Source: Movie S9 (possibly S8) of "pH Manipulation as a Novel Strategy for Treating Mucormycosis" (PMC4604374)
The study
The authors expose spores of Mucorales fungi (Rhizopus microsporus, Lichtheimia corymbifera, Mucor circinelloides), which cause the infection mucormycosis, to acetic acid and other acids in culture medium, and test what this does to germination, growth, viability and intracellular pH.

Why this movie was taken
In patients, spores may have germinated before treatment begins, so this series (Movies S6 to S9) films spores that had already germinated, each movie at a different acetic acid condition. Neither the text nor the frames state the condition in this file; it could be any concentration used or an acid-free control. The species is also not stated. The view is a single greyscale transmitted-light panel with no fluorescent marker described. Methods give a 20x long-working-distance objective and 18 h of imaging. The printed clock runs from 0 min to 1000 min in the last usable frame; the frame interval is not stated. No scale bar is visible.

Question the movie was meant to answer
What do already germinated spores do over time under this condition, and does their growth change?

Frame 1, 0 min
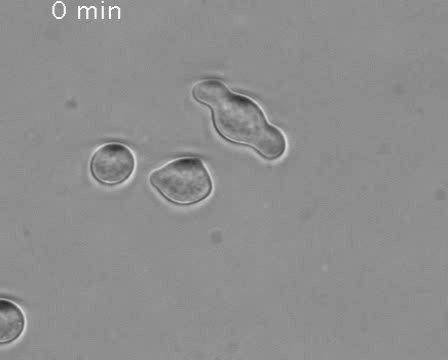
These are Mucorales spores leaving dormancy, each a single cell enclosed by a wall. In this group, a spore given water and nutrients first takes up water, restarts metabolism and swells evenly as new wall is laid down all round. It then breaks symmetry: secretory vesicles carrying membrane and wall-building enzymes are directed to one or a few sites, and turgor pushes the softened wall out there as a germ tube, which extends at its tip into a largely septum-free hypha.

The cells here span that sequence. Two are still round, probably swollen but not yet polarised; one has drawn out into a blunt point, with an angular opposite side that may be a second site; the most advanced has two short, broad germ tubes at opposite ends of the spore body. All have smooth, unbroken outlines and finely granular contents, consistent with intact cells, though this does not prove viability. The dark cap on the same side of each is probably optical, not an organelle.

The test is whether this growth continues. Undissociated acetic acid can cross the membrane and release protons inside, costing ATP to pump out, so strong acid stress could stall tips. The condition is unknown, and one frame cannot show whether these tips are growing.

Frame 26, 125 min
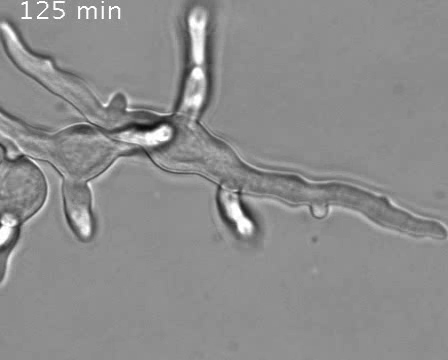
These germlings are growing and branching, so this condition does not stall tips in the first two hours. Extension is slight for about 20 min, then quickens and keeps quickening: beyond its first side branch, the leading tube of the bipolar cell gains about 4% of the field width between 65 and 75 min and about 8% between 115 and 125 min. That acceleration suits a growing cytoplasm supplying more vesicles to the apex, though early acid adjustment or warming of the culture could explain the initial lag.

New polarity sites keep appearing: branches bud beside the bipolar spore body by 60-65 min, and another farther along the main hypha by 115 min. The angular cell forms three tubes, confirming that its corners were growth sites. The neighbouring round spore swells further, then points and buds between 65 and 85 min, so it was viable but later in the programme. Very bright tubes probably tilt out of focus.

The cells are not anchored: the angular one turns and meets both neighbours by 30 min, so separate germlings grow as one cluster. Such growth needs turgor and ATP, arguing against severe cytoplasmic acidification.

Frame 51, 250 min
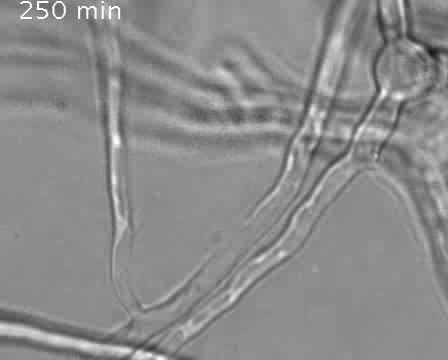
The germlings are becoming a branching mycelium. Between 125 and 145 min the leading tube grows on, the small bud beneath it lengthens, and a new branch emerges farther along, where the wall showed only a slight kink at 125 min. By 160 min that branch has about doubled its 145 min length. The stub near the spore body barely changes by 145 min, so growth sites advance unequally, probably because they compete for secretory vesicles.

All this happens while the whole cluster slides past fixed specks and leaves the view by about 175 min; flow, drift or pushing by hyphae could move it. Growth can still be read: an open apex in focus from 175 to 195 min advances relative to the bends in its own hypha by about 7% of the field width every 5 min after 185 min. That is faster than the first germ tube managed at 115-125 min, as expected if a larger cytoplasm feeds each tip.

By 250 min long tubes cross at several depths beside a round, tube-bearing spore body. Elongated clear spaces behind the apex are plausibly vacuoles, common in older hyphae. I see no sign of growth inhibition.

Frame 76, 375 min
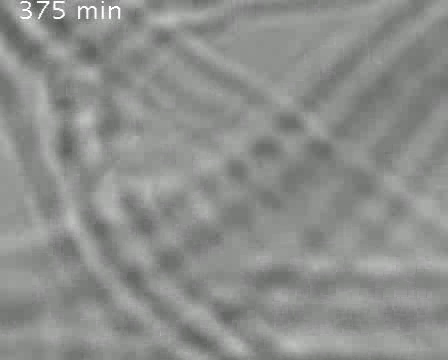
The germlings now form a loose, three-dimensional mycelium, with hyphae passing over one another at several depths. By 375 min they cross the whole field, nearly all out of focus. This probably reflects continued tip extension and branching, but crowding does not rise steadily: the view is sparse at 310 min and dense again by 355 min. Different parts of the colony are passing through the view, carried by flow, drift or pushing hyphae, so density cannot be read as a growth rate. From 360 to 370 min a rounded, granular body passes with hyphae running out of it, probably a spore body at a colony centre.

One sharp blunt end probably is a growing apex: between 285 and 290 min it gains nearly a fifth of the field on the hypha it crosses, though layers at different depths may slide past one another. Another end stays the same distance from a bend in its own hypha from 330 to 355 min, so it is stalled or simply leaves focus there.

At 270 min a sharp hypha has continuous walls and elongated clear spaces, probably vacuoles. I see no collapse or lysis, but blur could hide either.

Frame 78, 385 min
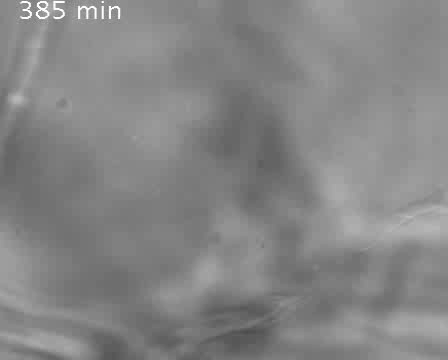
The mycelium is moving through the view as one connected piece, so this change is displacement rather than growth. The hyphal bundle and its crossing neighbours keep almost the same arrangement between 375 and 380 min while travelling about half the field. By 385 min the bundle has left and a thin strand has made a similar step in the same direction. Tip extension adds length at apices and could not carry whole hyphae sideways like this. Branched, entangled hyphae probably hold together as a floating mat that flow or growth elsewhere can push. A small speck stays in place, which argues against stage drift if it lies on the dish, but not if it lies in the optics.

The strand is narrower than the main hyphae and beaded with bright points. It could be a fine branch, a rhizoid-like filament or an emptied hypha; its contents cannot be resolved. The broad shadows at 385 min are probably hyphae far from focus, so the sparser view does not indicate fungal loss, lysis or slowed growth.

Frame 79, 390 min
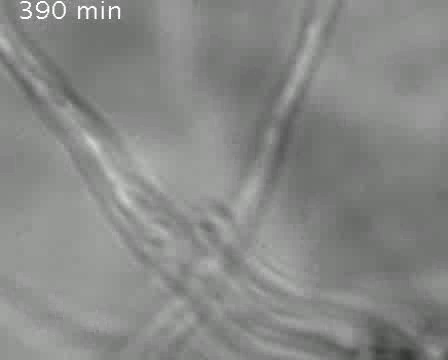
The mycelium is still being carried through the view, and a denser part of it has now arrived. Several full-width hyphae occupy what was nearly empty medium five minutes earlier, converging on one crowded region, and none ends in a visible tip there. The early germ tubes advanced far too slowly to build this in five minutes, so it is displacement. It supports the reading that the sparse view at 385 min was not fungal loss.

Where the hyphae converge, several run side by side and bend together, while others cross beneath. They may be true branches sharing cytoplasm, or separate hyphae gathered into a strand; overlapping walls hide any junction. Either arrangement could help tie the mat together so that it moves as a unit.

The broad hypha entering the junction keeps continuous edges, with elongated bright streaks inside, possibly vacuoles, although defocus fringes can look similar. I see no collapse, but current tip growth cannot be judged.

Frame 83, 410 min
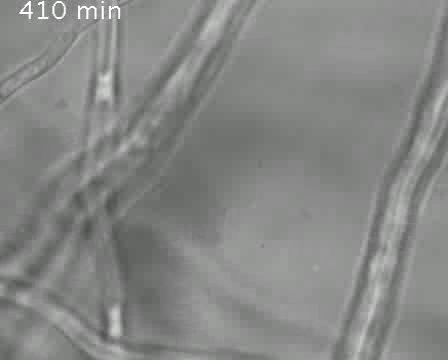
The mycelium keeps sliding through the view, and sparse and crowded stretches alternate because different parts of one mat arrive. A dense layer at 395 min gives way to mostly blurred hyphae at 400 min. What appears to be one hypha, with a gentle bend, then moves from the edge of the view to its middle by 405 min and to the far side by 410 min, with a second following roughly parallel. A speck stays put meanwhile. Whole hyphae moving sideways together again points to flow or pushing, not tip growth.

The newly arrived hyphae look intact: walls are continuous, and the sharply focused one at the upper edge is finely granular, as cytoplasm-filled hyphae are. Two narrower tubes at the crossing hold short, bright blocks with abrupt ends. These could be cytoplasm beside an occasional septum, which Mucorales can form in older hyphae, vacuoles, or merely refraction where tubes tilt or overlap. No lysis is visible, but growth still cannot be measured.

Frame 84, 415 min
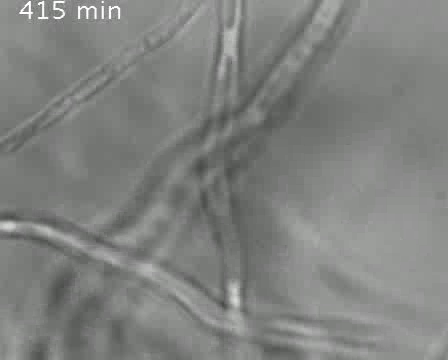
The mycelium is still drifting as one connected piece. The crossing hyphae keep their triangular arrangement while moving together by about a quarter of the field, and the neighbouring parallel hypha has left the view. The upper part shifts slightly differently from the lower and comes into sharper focus, so the mat is probably flexing or tilting as it is carried.

The newly revealed stretch of the narrow upper hypha shows elongated clear spaces separated by short partitions. These are probably vacuoles with cytoplasm between them, although occasional septa are possible. This refines my earlier description of that hypha as simply granular. In the upright hypha, the upper bright block now has forked ends facing rounded clear spaces, as cytoplasm squeezed between vacuoles would. The lower block stays beside an overlapping hypha, so refraction there remains plausible.

Older parts of growing mucoralean hyphae are often vacuolated, so this alone does not show acid damage. Walls look continuous where in focus, but no apex can be followed to test growth.

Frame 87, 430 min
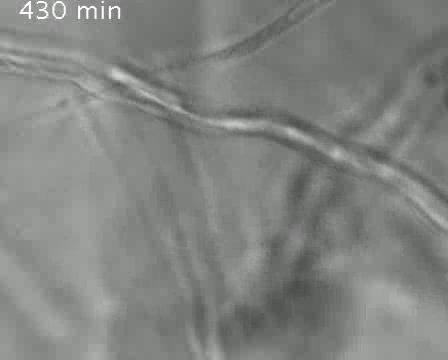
The mat is still being carried through the view, but the transport is slowing. The wavy hypha and its neighbours shift by roughly 30% of the field width by 420 min, then 20%, then 12%. Blurred hyphae at other depths keep pace, so the network is moving as a unit. Fading flow, or entangled hyphae settling after a push, could explain the slowdown; it is not slowing growth.

Along the wavy hypha, bends and bright spots keep nearly the same spacing, so this stretch is not measurably elongating. That is expected of fungi, whose older walls are stiff and which add length at apices. The spots are probably gaps between vacuoles or refraction at bends, rather than moving cytoplasm.

A second tube newly in view lies against this hypha and merges with it at an oblique step. This could be a branch junction, a blunt tip or simple overlap, and it does not visibly advance. The vacuolated narrow hypha blurs by 420 min, probably from tilting. I see no lysis.

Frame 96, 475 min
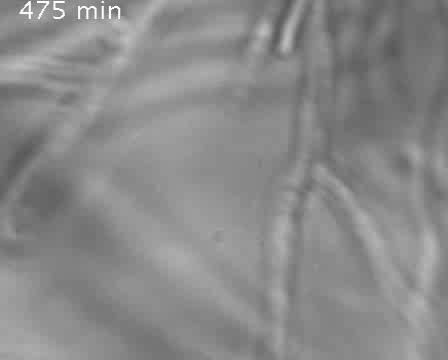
The mat has not settled: its transport nearly stops, then builds up again. The wavy hypha is carried toward the edge of the view by 440 min and the network only creeps until 455 min, while an upright hypha sharpens as it comes into focus. The mat then moves by about a third of the field by 460 min and by progressively more in each step, until a forked hypha travels more than half the field between 470 and 475 min. The slowing at 430 min was therefore temporary. This smooth build-up suits a change in flow better than entangled hyphae that catch and suddenly release, though the driving force is not visible.

At 465 min a rounded outline passes with many hyphae converging on it, probably an old spore body at a colony centre, so the moving mat still carries its founding cells.

The fork keeps much the same angle as it moves, so it is probably a true branch sharing cytoplasm, although overlap remains possible. Faint cross-lines just below it could be a septum or overlapping walls. A bright tube nearby ends abruptly and may be an apex, but whether it grows cannot be shown. No collapse is visible.

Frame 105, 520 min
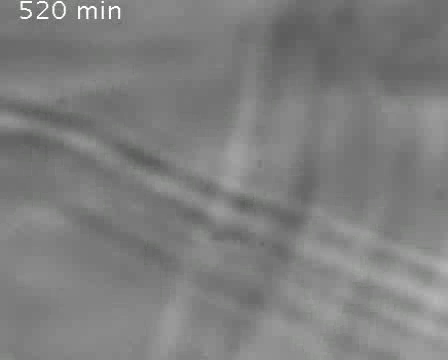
The mycelium now sways back as well as forward, which makes one-way pushing by growing hyphae a less complete explanation for its transport. The forked hypha has left the view by 480 min as the network moves on by well over half a field, and a beaded, curved hypha or strand passes at 490 min. From 500 min one set of roughly parallel hyphae, crossed by blurred ones at another depth, can be followed: it shifts about 40% of the field width by 505 min, slows by 510 min, then by 520 min has returned most of that way. The crossing travels with it while small specks stay put. Reversing flow would do this; so might elastic recoil of a mat anchored somewhere out of view.

The parallel hyphae separate slightly at a bend, so they are probably loosely gathered tubes, though defocus fringes make their number uncertain. Their outlines stay continuous and no collapse is visible, but no apex can be followed, so growth remains untested.

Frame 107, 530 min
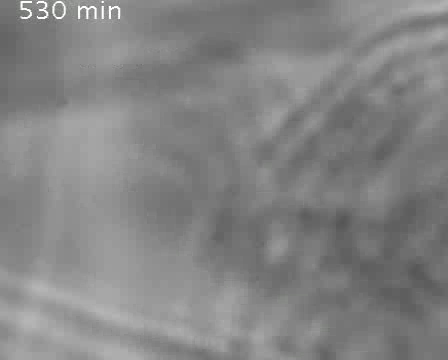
The mycelium keeps swinging back, and this return brings a dense tangle into sight again. The crossed parallel hyphae move by a little under half the field width by 525 min, and the network moves about as far again by 530 min, in the direction it had already turned to before 520 min. Blurred hyphae at another depth keep pace. The backward movement built up gradually before levelling off, which suits a slow change of flow or a sustained pull better than free elastic recoil, which should be fastest at first.

The arriving region is mottled and bordered by a curved hypha, or several running side by side. It lies in the same place relative to the parallel hyphae as the tangle that passed at 490-495 min, so it is very probably that tangle carried back. It was therefore transported, not grown here, and the mat kept its layout while it swung. It is probably a knot of overlapping hyphae, perhaps with swollen spore bodies near a colony centre. The mottling could also be vacuolated contents, but defocus prevents a choice, and it should not be read as lysis. No apex is traceable, so growth remains untested.

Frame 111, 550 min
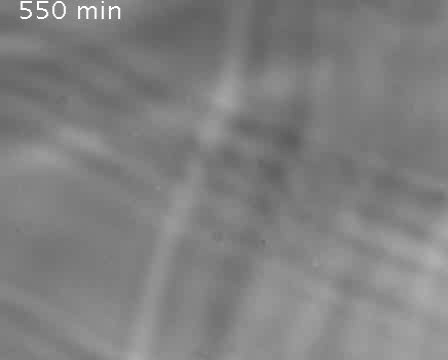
The drift of the mycelium has reversed again. The mat is carried back by a little over a third of the field until 535 min, then turns: it moves the other way by about 14% by 540 min, a little over a third by 545 min and roughly three-quarters by 550 min. The hyphal bundle beside the tangle keeps pace, so the two are probably physically linked. Free elastic recoil should be fastest at first, so this accelerating return better suits changing flow or a snag giving way, though the force is unseen.

As the tangle passes, hyphae splay from a dense core, which favours overlapping hyphae over vacuolated contents as the source of the mottling. The core may be a colony centre, but I cannot resolve a spore in it.

By 550 min a broad upright hypha crosses the whole view over a blurred bundle. It lies where an upright hypha crossed the parallel set at 500-525 min, so it is probably the same crossing brought back rather than a new hypha. The blur comes from depth and does not indicate lysis. No apex can be followed, so growth remains untested.

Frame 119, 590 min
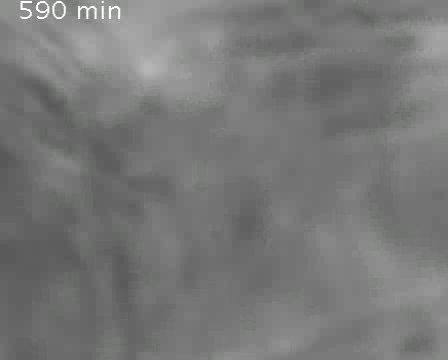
The mycelium is now travelling in one direction again, and quickly: each 5 min step from 550 to 570 min covers roughly 80% down to 55% of the field, yet successive views still overlap and fit together. The parallel hyphae seen at 550 min run on into the view at 555 min, followed by a mottled tangle by 565 min and a long hypha at a different angle by 570 min. These are neighbouring stretches of one continuous mat, not hyphae that grew between views. A converging knot follows at 575 min, where the overlap is too small to match. By 585-590 min the step has fallen to about a third of the field, with a rounded clear area and a dark spot moving together. The clear area is probably medium between hyphae rather than a swollen cell.

Some overlapping fungal material is present in every view, unlike the sparse moments earlier. That fits a mat thickened by continued growth, but chance sampling of dense regions would look the same. By 590 min nearly everything is out of focus, so neither wall integrity nor tip growth can be judged, and the fading outlines are not evidence of lysis.

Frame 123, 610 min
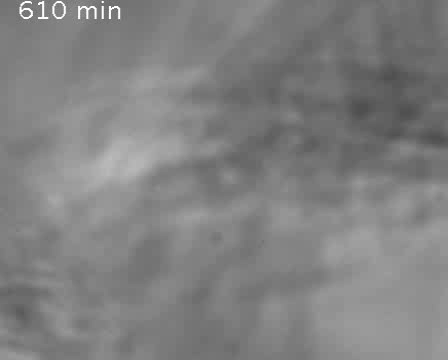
The mycelium makes a smooth U-turn as one linked mat. Two bundles of hyphae converging around a clear gap still advance by about a fifth of the field width by 595 min, then by less than a tenth by 600 min. They swing sideways and head back, slowly at first, covering over a quarter of the field between 605 and 610 min. A turn that slows, curves and speeds up suits swirling medium or a mat swinging around an attachment out of view better than a push along one line, though neither cause is visible.

As it moves, one bundle regains parallel hyphal outlines by 595 to 605 min, supporting the reading that the blur at 590 min came from depth, not lysis. The other brings in a mottled tangle by 610 min; its rounded spots could be hyphae seen end-on, vacuoles or spore bodies, which the blur cannot separate. Growth remains untested, because no apex can be followed.

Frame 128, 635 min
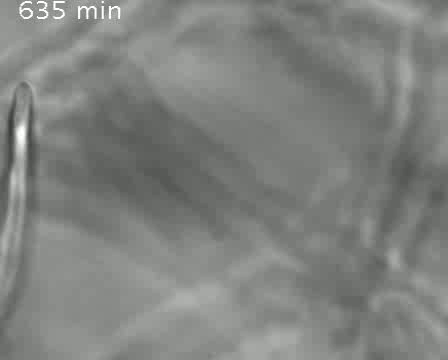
At least one branch is still growing more than ten hours in, the first direct evidence since open apices could be followed in the first five hours. A sharply focused hypha with an intact, rounded apex enters by 620 min, and at 625 min it carries a short bud behind that apex. By 630 min the parent hypha has drifted by about 60% of the field width, yet the free part of the bud has roughly doubled in length from the same junction. Drift cannot lengthen a branch relative to its parent; tilt could, but base and tip are both in focus.

A second apex arrives by 630 min, its hypha converging with the first just out of view, so they may be sister branches. Whether either main apex advances cannot be told: the focused hyphae as a whole slide past the deeper, blurred layer, the bud's own junction shifting against it by about a tenth of the field in 5 min. The deeper hyphae are therefore no fixed reference.

Bud growth needs turgor, wall synthesis and vesicle delivery, so this condition has not stopped every tip. The darker tip caps may be vacuole-poor cytoplasm or refraction. Growth rate across the mat remains unknown.

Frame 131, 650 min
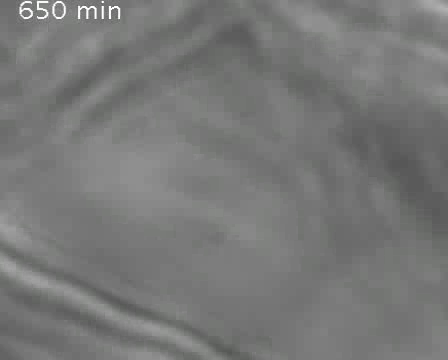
The mat is being carried steadily through the view again, and this takes the growing tips out of sight before their extension can be checked further. The knot where hyphae converge moves by about half the field width between 635 and 640 min. The crossing of hyphae arriving behind it, with its dark spot, travels about 40% by 645 min, and the hyphae following shift by roughly half by 650 min, all in much the same direction. Three similar steps suit sustained flow or a continued pull better than elastic recoil, though earlier runs like this reversed.

The long hypha beside the crossing keeps pace with it, so the two are probably linked. Its faded end shows no clear growth relative to the crossing and may simply leave focus.

By 650 min blurred hyphae border an open area, probably medium, so this sparser view does not indicate fungal loss. The one sharper hypha has continuous edges and no visible collapse. The evidence that growth persists therefore still rests on the bud at 625 to 630 min.

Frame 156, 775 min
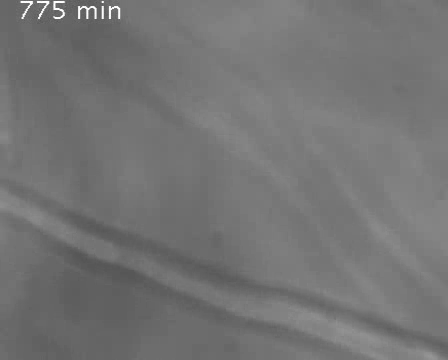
The mat is settling. Fast displacement gives way to a slow creep, as expected if the growing network has wedged or anchored itself, or if flow has faded. Converging hyphae at 670 min are replaced by blurred ones by 690 min, when a single hypha begins to enter. That hypha is then traceable through 775 min, moving mostly sideways by about 40% of the field height in 85 min and more slowly after 735 min. Earlier shifts covered about as much in five minutes. The deeper, parallel hyphae creep in roughly the same direction while a small speck stays put, so they are probably still linked.

At this pace, gentle pushing by growth elsewhere becomes plausible again, but the slowdown itself says nothing about growth rate. The hypha keeps continuous walls and shows no new branch or collapse; its broader dark edges are probably defocus. A small bright step inside could be a vacuole boundary. Both ends lie out of view, so tip growth remains untested.

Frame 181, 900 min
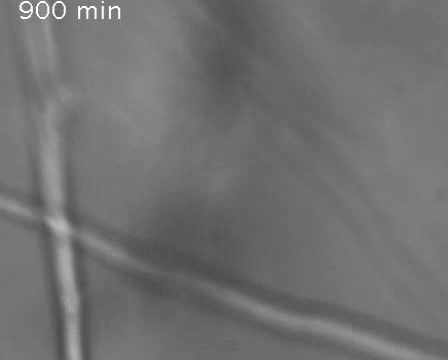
A hypha is extending at its tip across the settled mat, the clearest evidence of late growth so far. A blunt apex enters by about 780 min, reaches the long transverse hypha by 795 min, lies well beyond it by 815 min, nears the edge of the view by 840 min and has left by 855 min. It advances fairly steadily, by about 16-19% of the field height every 20 min, while the transverse hypha barely moves. The new hypha drifts slowly sideways, but from 840 min a kink along it hardly shifts lengthwise, so sliding is an unlikely explanation.

At this pace a tip covers only about 4-5% of the field height in five minutes, supporting displacement as the cause of the earlier jumps. Some tips therefore still had turgor, wall synthesis and vesicle delivery after 13 h, so this condition does not arrest growth completely. The pace is about half that of the open tip at 185-195 min, but these are different hyphae, and one tip cannot show whether the colony has slowed.

A faint spur at the kink from about 860 min could be a new branch or a hypha out of focus. The transverse hypha's thinner bright core is probably a focus effect, not shrinkage.

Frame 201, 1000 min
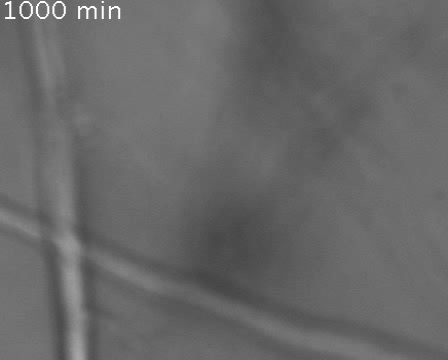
The settled network now only creeps, and no open apex crosses it, so this last interval adds little direct evidence of growth. The crossing hyphae move together by about 5% of the field height in 100 min, a distance the earlier tip covered in roughly five, so this is slow displacement. Their gradual blurring probably reflects a change of depth, and their continuous outlines show no collapse.

The spur at the kink travels with its hypha without lengthening, so a stalled site or attached material fits better than a growing branch. Below the crossing, faint streaks appear beside the upright hypha by 920 min, persist and seem to reach farther from it by 985 min. They could be a side branch tilting out of focus or a deeper passing hypha, as no junction is resolved.

Transmitted light falls by about 8% over the interval while the hyphae in view keep their arrangement. More fungal material building up outside the focal plane would do this, which would fit continued growth, but a lamp or exposure change cannot be excluded.

Overall, germlings kept branching early and some tips still grew after 13 h. That fits an acid-free control or a tolerated dose, but cannot exclude partial slowing.

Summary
Mucorales spores swell, choose one or more growth sites, and push out germ tubes by turgor and, as known from other fungi, vesicle delivery to the tip. The tubes branch into hyphae that lengthen at their apices. At 0 min the cells ranged from round spores to a germling with two tubes; within 30 min these unanchored cells had gathered into a cluster. Extension was slight for about 20 min, then accelerated: the leading tube roughly doubled its pace between 65-75 and 115-125 min, and an open apex at 185-195 min ran faster still. A lagging round spore polarised between 65 and 85 min, and new branches were visible by 65, 115 and 130-135 min. By 250 min long hyphae crossed at several depths. From about 115 until 670 min the mycelium was carried through the view as a connected mat, so changes in density do not measure growth. A short bud roughly doubled in free length between 625 and 630 min. Once the mat had settled, an apex crossed another hypha and left the view between 795 and 855 min. To 1000 min the network only crept. I saw no lysis, though blur could hide it.

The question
Largely yes for whether they grow, only partly for how growth changes. Already germinated spores lengthened, polarised and branched at once, sped up over the first three hours, and still had a growing bud at 625-630 min and an advancing apex at 795-845 min. The condition therefore did not arrest growth. The late apex moved at about half the pace of the one at 185-195 min, but these are single, different hyphae, so late slowing is neither shown nor excluded. The companion movies give context. In sm7 the germlings shrank and never extended; in sm8 a germling resumed only after about 165 min while another turned granular and stayed arrested; in sm10 growth began at once, as here. This file therefore belongs to the least inhibited end of the series: an acid-free control or a dose the fungus tolerates. The frames cannot say which. Movie sm6 starts with small ungerminated spores, so the germinated series is probably sm7 to sm10, and this file is probably Movie S8.

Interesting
First, neighbouring spores differ in timing and number of growth sites: one stayed round until about 60 min, while the angular cell made three tubes. This could reflect differences in reserves, size or nuclear number, and late starters might respond differently to acid, as the mixed outcomes in sm8 hint. I am confident of the difference, not its cause. Tracking many spores with nuclear and polarity markers, with acid added at set stages, would test it.

Second, hyphae behind the tips contain elongated clear spaces (205, 270 and 415 min), probably vacuoles. They may simply fill older hyphae or help buffer cytoplasmic pH. I am moderately sure they are vacuoles and unsure of their role. A vacuolar dye with a cytoplasmic pH sensor, across acid doses, would help.

Third, the mycelium moves as a unit and swings to and fro over several field widths: back at 510-535 min, onward at 540-595 min, back again by 610-665 min, then it settles. A tangle and a crossing seen at 490-525 min very probably return at 530-550 min with the same layout. Its speed changes smoothly, which suits slow flow acting on a loosely held mat, though anchorage or entanglement could shape the path. Coherence is clear, the cause is not. Wide-field imaging with tracer beads would separate these.

